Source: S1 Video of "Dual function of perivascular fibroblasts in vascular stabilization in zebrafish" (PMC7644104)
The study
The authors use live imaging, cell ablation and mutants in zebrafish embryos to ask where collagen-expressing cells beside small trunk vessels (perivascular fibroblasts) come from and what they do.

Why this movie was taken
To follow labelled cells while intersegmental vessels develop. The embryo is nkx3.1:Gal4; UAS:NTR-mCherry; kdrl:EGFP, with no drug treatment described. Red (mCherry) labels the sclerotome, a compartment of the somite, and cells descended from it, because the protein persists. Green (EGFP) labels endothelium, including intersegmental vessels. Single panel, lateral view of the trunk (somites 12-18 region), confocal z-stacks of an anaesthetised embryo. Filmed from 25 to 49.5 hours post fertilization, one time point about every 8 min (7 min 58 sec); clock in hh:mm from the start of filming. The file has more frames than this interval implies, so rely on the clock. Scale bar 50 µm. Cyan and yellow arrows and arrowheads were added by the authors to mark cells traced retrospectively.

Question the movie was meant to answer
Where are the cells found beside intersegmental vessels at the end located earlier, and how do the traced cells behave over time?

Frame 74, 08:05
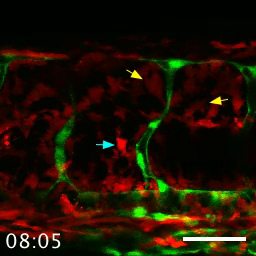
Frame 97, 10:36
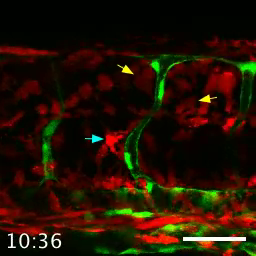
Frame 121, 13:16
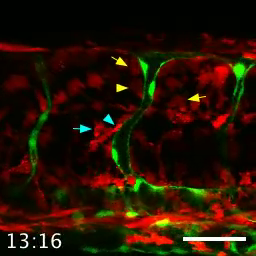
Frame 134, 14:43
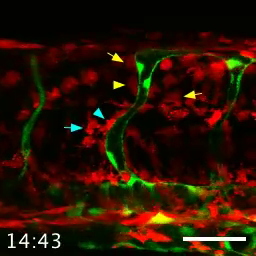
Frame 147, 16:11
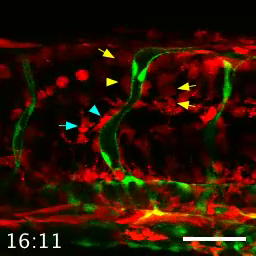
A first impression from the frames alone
Before mitosis the precursor points processes at the vessel, and one daughter then occupies that same direction. Seen: from 09:49 the detached cell has branches directed toward the wall. It is more compact by 12:04, is followed as two at 12:12, and by 12:28-13:08 one daughter is a spindle in the former branch direction with its tip at the wall. The sibling stays off the wall. Inference: protrusions or retraction fibres may keep a memory of vessel direction through division, biasing spindle axis or daughter migration and yielding one wall cell and one reserve cell.

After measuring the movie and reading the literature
Daughter cell reuses its mother's path to vessel
In one filmed cell, a fibroblast precursor reached an arm toward a blood vessel and pulled it in to divide, and about 20 minutes later one daughter stretched to nearly the same spot and settled there; whether the mother's arm guided it is untested, and that daughter was probably also the nearer one.

The tests that would show a memory of vessel direction either cannot be run here or do not favour it. Only one division qualifies, no fibre is visible through mitosis, and the division axis does not follow the branch. What remains is a real sequence in one cell.

The cyan-marked precursor lies near the bend of an intersegmental vessel. From about 09:40 it has an upper-right branch toward the dorsal part of that bend. This is one of four or five arms, and not the shortest path to the wall. The cell then rounds. Red signal in the branch sector falls from 54-68 to 8 at 12:04 and 12:12, recovers to 48 at 12:20 and reaches 106 at 12:28. Near the wall, the new extension lies within about 3 µm of the old one. Nearer the body it differs: two prongs before, one ridge after, and from a fixed centre the angle shifts by about 25°. The whole-outline match is weak, rank 6 of 72 rotations. The daughter stays on the wall and its sister stays off it to the end. The lower-left half of the 'spindle' may belong to another cell or the sister.

Position may be enough to explain the outcome. At 12:12 the two lobes are 9.5 and 18.2 px from the vessel; in the yellow division the wall daughter is also nearer, by only 1.8 px. That is 2 of 2, with the cyan identity inferred and the yellow difference within error. The lobes are separated along about -45°, far from the branch, although an arrow partly covers one and depth is unknown. In the two other cells measured, division follows the mother's long axis within 9-12°. A fresh response to the same attractant would look identical. 'Reserve cell' is not shown.

Repeats are lacking. The yellow mother already lay along the wall. An unannotated straddling cell keeps two legs before and after rounding, by eye, with one shortened rather than lost. S2 and S3 begin later.

The source paper reports the lineage outcome, and Fig 2B skips the division; Figs 1, 7 and S2 add no branch re-use. Daughters re-spreading into the mother's footprint along retraction fibres is known in culture (PMC7614879), leaving one in-embryo example as new. A membrane label at one-minute intervals over many divisions, comparing branch angle, division axis and each sister's distance to the wall, would decide.

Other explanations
(a) Fresh attraction or contact guidance without memory: the vessel or a neighbouring red cell draws mother and daughter to the same spot. FOR: dim red cells already lie along the wall above and below; the branch was undetectable for two time points. AGAINST: nothing measured here. About 25%.
(b) The protrusion sets the spindle axis. AGAINST: the two bright lobes at 12:12, about (x 100.5, y 131.5) and (107, 138), are separated along about -45° in projection, roughly 65-70° from the branch (one lobe partly covered by an arrow, depth unknown). In 2 of 2 other cells where both values could be measured, division followed the mother's long axis: 104° versus about 113°, 15° versus about 27°, the ordinary long-axis rule. About 5%.
(c) Chance: five arms with ±10° tolerance cover about 28% of directions (my calculation). About 5%.
(d) Projection overlap with another cell: likely for the lower-left half of the spindle, unlikely for the upper-right part, which goes and returns with rounding.
(e) 'Reserve cell': the sibling is only seen to stay interstitial.

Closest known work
Nearest: PMC7614879 (opened): retraction fibres keep a memory of interphase shape and daughters re-spread along them into the mother's footprint. Same principle; there in cultured epithelial cells with fibres seen. What is left as new: one in-embryo example in a perivascular fibroblast precursor, without the fibre.
PMC7619237 (opened): interphase shape sets mitotic mode and daughter asymmetry in zebrafish intersegmental vessel tip cells; those keep their elongated shape, this cell rounds.
PMC10553821 (opened): newborn dermal mesenchymal cells migrate fast and persistently; division plane follows tension. No protrusion memory in passages read.
PMC6235400 (opened): sclerotome daughters become tenocytes plus interstitial cells. No protrusion angles in passages read.
PMC12425304 (opened): Pdgfra-guided migration of these precursors; relevant to rival (a).
PMC4910015, PMC7521479 (abstracts only): adhesion geometry, retraction fibres and spindle orientation.

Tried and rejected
Drift: after registration the branch still goes and returns. Repeated frames: ignored. Arrows: masked; they hide part of the upper-left daughter at 12:12-12:28. Control rays: at -10° the outer signal does not come back, at +75° it is near zero beyond about 10 px until the sibling spreads. Rotation test: weak. Footprint overlap: weak support only. Search for other divisions: 8 candidates viewed including this cell; one (frame 43) is not clearly a division; none other shows one separate branch running to a vessel, though the straddling cell (frame 18) keeps two legs. Automatic peak separation failed for the cyan cell and one other, so the cyan axis was read from pixel values. The cyan mother's own long axis was unreliable (35-53°, aspect ratio 1.1-1.7, with neighbours included).

